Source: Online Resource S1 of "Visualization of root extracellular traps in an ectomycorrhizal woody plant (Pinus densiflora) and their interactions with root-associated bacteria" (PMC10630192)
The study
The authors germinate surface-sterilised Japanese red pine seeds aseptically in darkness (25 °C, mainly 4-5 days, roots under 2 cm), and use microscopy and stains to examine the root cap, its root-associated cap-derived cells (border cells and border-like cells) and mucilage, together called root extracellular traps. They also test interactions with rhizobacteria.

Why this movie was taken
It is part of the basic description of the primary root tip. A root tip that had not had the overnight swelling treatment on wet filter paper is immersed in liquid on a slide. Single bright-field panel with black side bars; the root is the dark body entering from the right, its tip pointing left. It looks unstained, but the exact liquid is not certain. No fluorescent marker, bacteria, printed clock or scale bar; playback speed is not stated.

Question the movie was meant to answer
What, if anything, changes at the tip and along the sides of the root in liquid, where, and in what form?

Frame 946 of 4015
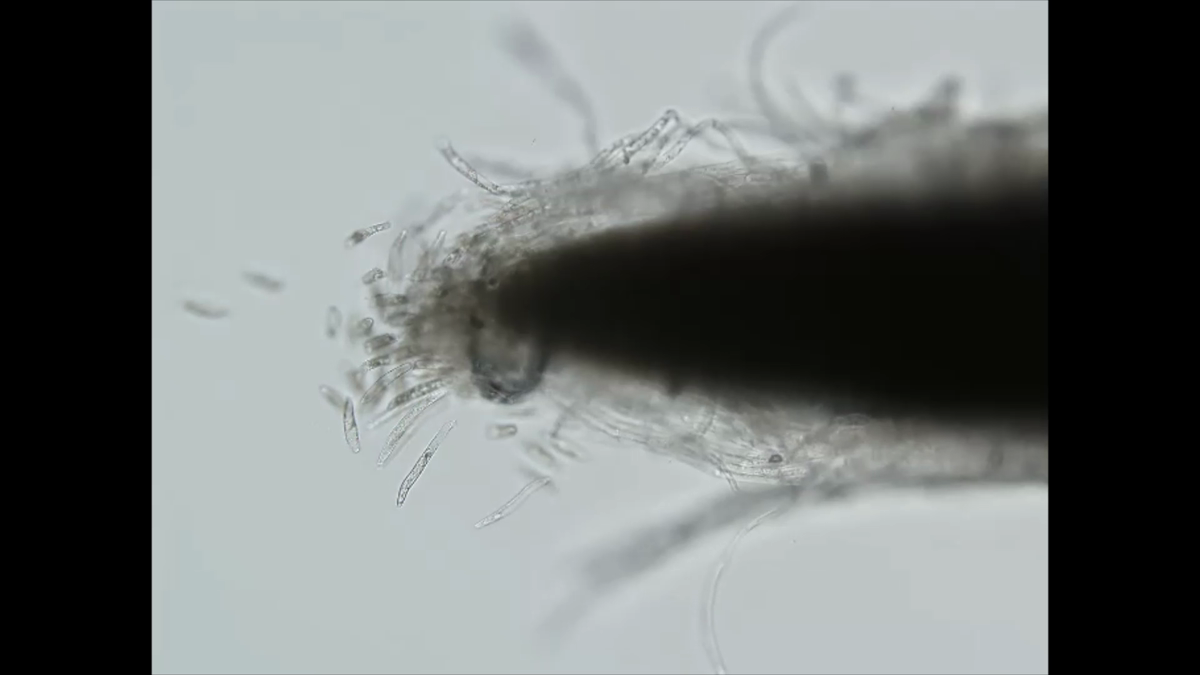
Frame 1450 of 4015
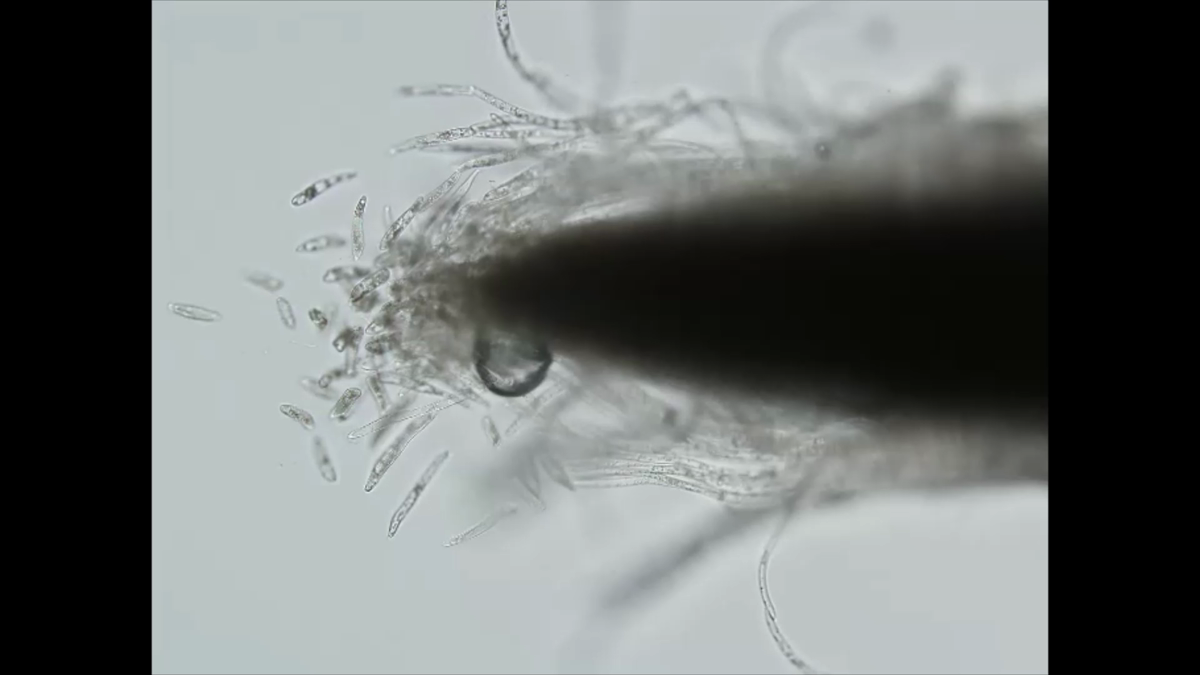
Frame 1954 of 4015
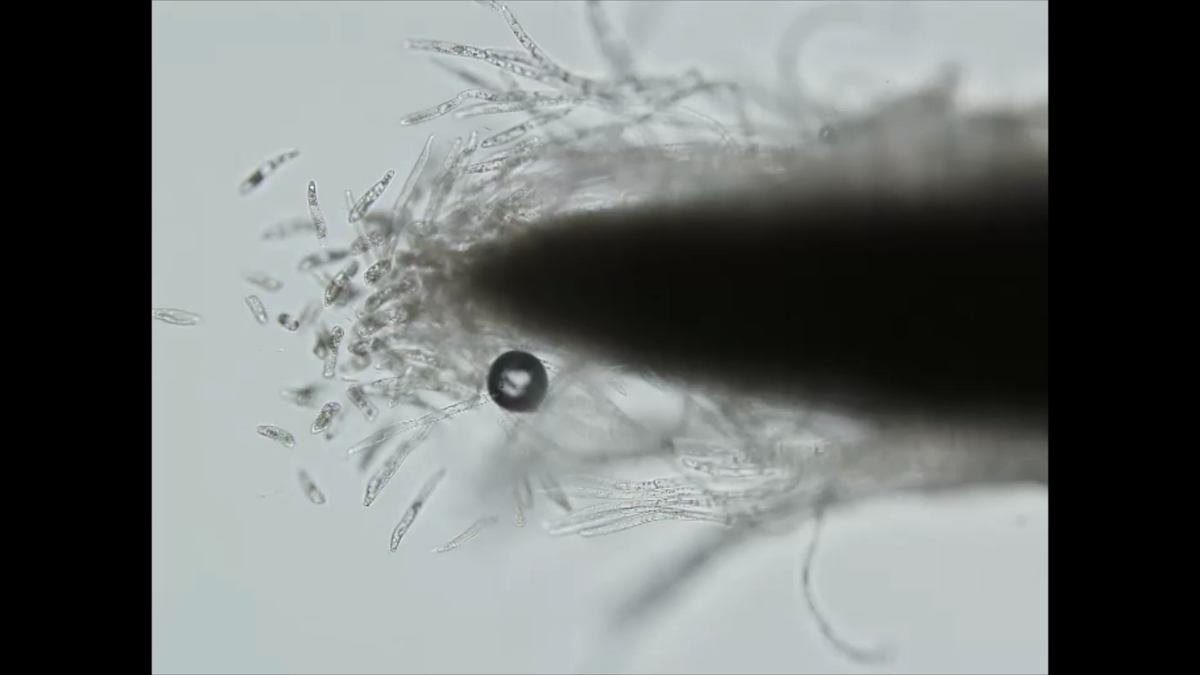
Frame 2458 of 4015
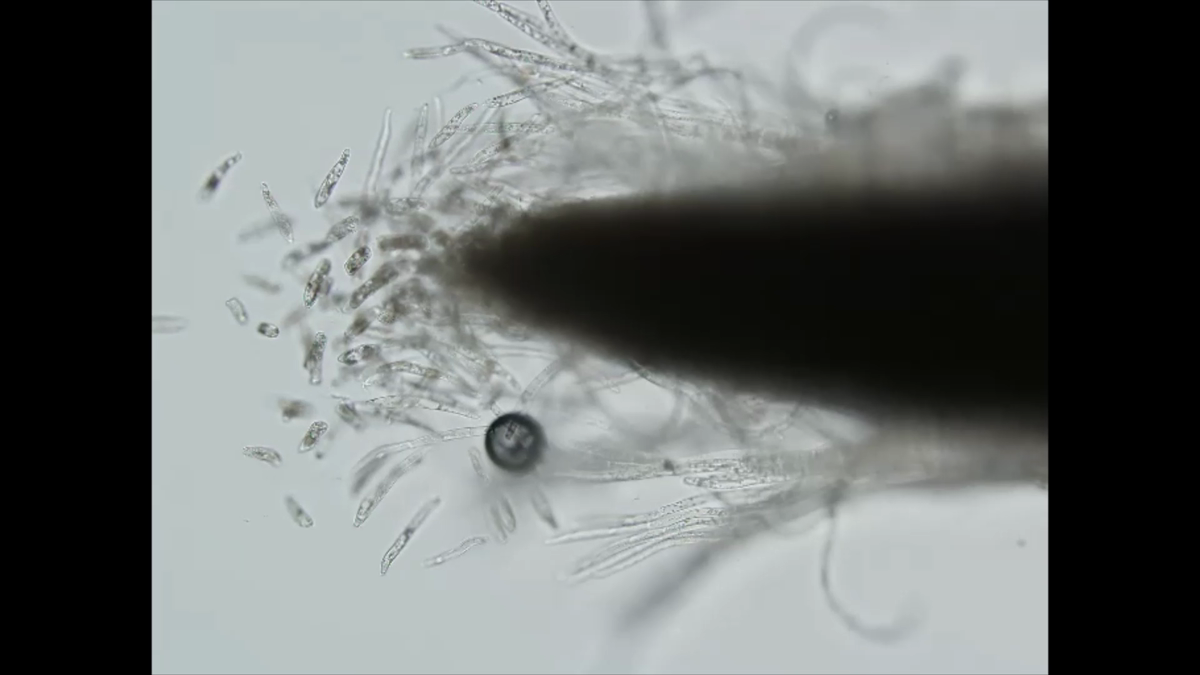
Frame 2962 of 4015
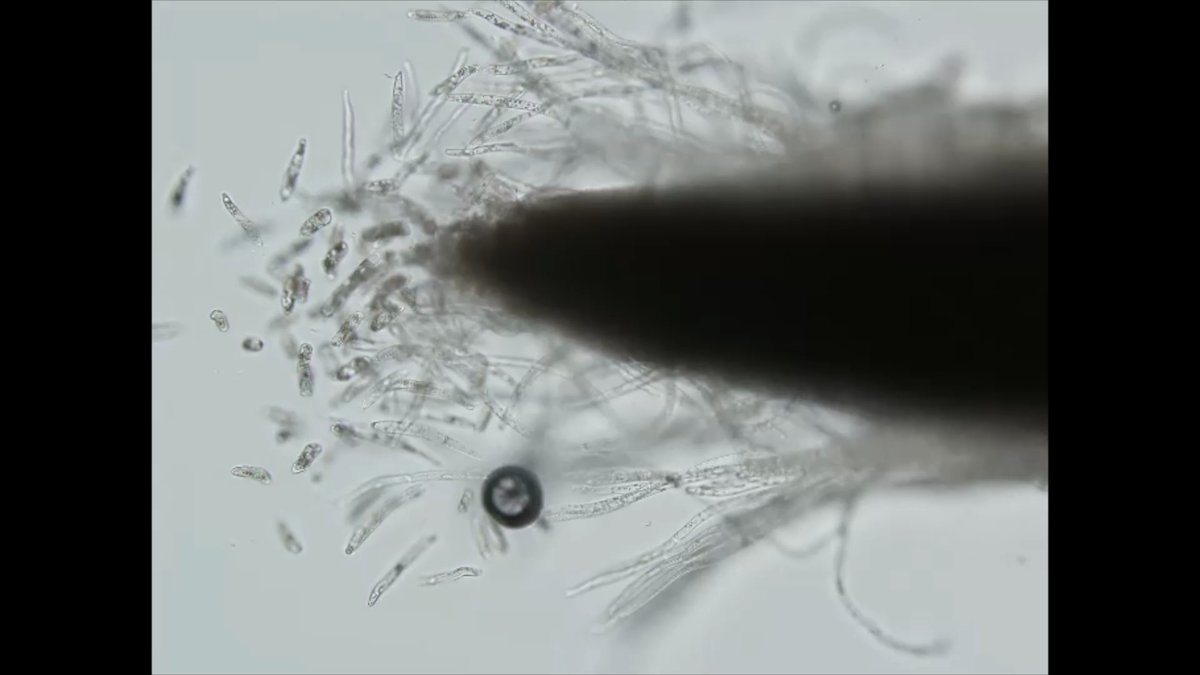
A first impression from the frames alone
Flank strips peel mostly from the apical end while their rear ends stay anchored. Seen: the finger-like sheet on the later-wetted flank has free ends toward the apex and a joined base toward the older root. Several strips on the first-wetted flank look similar, and the long files swing rearward about held bases. Inference: separation may run from tip to base, or the basal wall contacts may be stronger. Known: in gymnosperm roots the peripheral cap and cortex are not as sharply separated as in many angiosperms, so the strips could be continuous with outer root layers instead of being purely cap-derived. In Arabidopsis, lateral cap cell death and detachment have been described as beginning nearer the proximal edge, so this polarity could be a real difference. The notes describe hinges but not a shared polarity.

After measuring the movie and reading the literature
Pine root-cap strips open at the tip end
In one pine root flooded with water, all four side strips of cap cells that were caught coming loose let go at the end nearest the root tip while staying joined at the older end.

What could not be tested comes first. There is no second root filmed from the moment of wetting, no root wetted from the rear, and no section or wall label at a hinge. The cause therefore stays open, and the claim covers this root only.

A conifer root tip sheds single cells from its point and long files or sheets from its sides. The first reader said the side strips come free at the end facing the tip and stay held at the rear. I looked for releases that could be followed frame by frame and found four, two on each flank. All four freed the apical end first: an upper file at 407-449, an arched upper strip that bows and then springs free at 624-687, the lower flap at 638-659, and a long lower file that swings rearward by 946. I withdraw an earlier figure of about 18 strips, because many were fingers of one sheet. Two upper-flank structures stayed held at both ends while I followed them, so the pattern is not universal even here.

Does the opening run on toward the older root? On the lower flank two hinges move back by roughly 85-105 pixels while a knob on the root stays within 3 pixels sideways. On the upper flank one pivot hardly moves. Pivoting and two jumps in the record blur the size of the shift. I treat this part as likely, not shown.

The India-ink movie shows the same lie, but already open. Fig. 7a with its cells on looks similar, and after stripping is mixed. The two other movies opened cannot test it.

Liquid direction is an unlikely cause: the front passed in about 14 frames, and the releases came about 300 to over 700 frames later on both flanks. A plainer rival stands: tip cells have already parted, so the apical edge may be the only loose edge to lift. Stronger rear contacts or continuity with cortex are untested.

The paper reports the side layers and names the liquid as sterile water; I found nothing in it on which end frees first. The nearest paper I opened, on Arabidopsis, has detachment starting at the proximal lateral cap and running to the tip; a review says Acacia mangium sheets also slough toward the apex. What remains new is the opposite order in one flooded pine root, forced opening against natural shedding.

Verdict: a real, directional opening in one root, cause unknown. Filming several roots wetted from either end would settle much of it.

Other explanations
1. Geometry alone (about 40%, may act together with the above): apical cells part singly, so the apical edge is the only free edge to lift; no adhesion gradient needed. Not excluded.
2. Liquid direction (about 15%). For: the front crosses the tip and wets the lower rear last, frames 92-106. Against: it crosses in about 14 frames; the four releases come about 300 to over 700 frames later, on both flanks; Fig. 7a 'with RETs' shows a similar lie. That panel's wetting history is inferred from Methods, not stated in its caption. The direct test, wetting from the rear, does not exist here.
3. Rear continuity with outer cortex (about 20%, inference): bright field cannot show tissue identity.
4. Tearing in handling (about 10%): some cells lie displaced at frame 1, but four releases are seen in the movie.
5. Drift, focus or editing (under 5% for the release order): knob steady in x. For the size of the hinge shift, the jumps at 1900 and 2700 leave more doubt.

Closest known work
Nearest opened: PMC9245187. In Arabidopsis, detachment of the outermost cap layer starts in the proximal lateral cap and extends to the columella. Same: connected layer, directional release. Differs: opposite direction, developmental over hours, not flooding.
PMC7154840 (opened): breaks begin in lateral-cap files just above the quiescent centre, tip last.
PMC11811504 (opened): review; Acacia mangium lateral sheets slough acropetally, columella cells singly (citing Endo 2011, not opened; not found by).
PMC7650559 (opened): soybean elongated cells come off in stacks; no direction in the passages read.
PMC10630192 (source, opened): side layers, no direction found.
Left as new: apical-end-first opening of 4 of 4 followed strips in one flooded pine root.

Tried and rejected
Count of about 18 strips in frame 2458: withdrawn, not independent and bases not traced. Brightness kymograph hugging the dark root edge: mixed by overlapping layers. Automatic minimum tracker: sat on the search edge or the flap for most frames before 3256; only 3256-4012 kept (x 848 to 866). Knob template at frame 449: r 0.86, offset 48 px at the search limit, a false match. Rear-pointing hook as a counterexample: rejected, since it is event 1, which curls back later. Fig. 2c as a polarity test: too tangled. No scale or clock, so no rates.

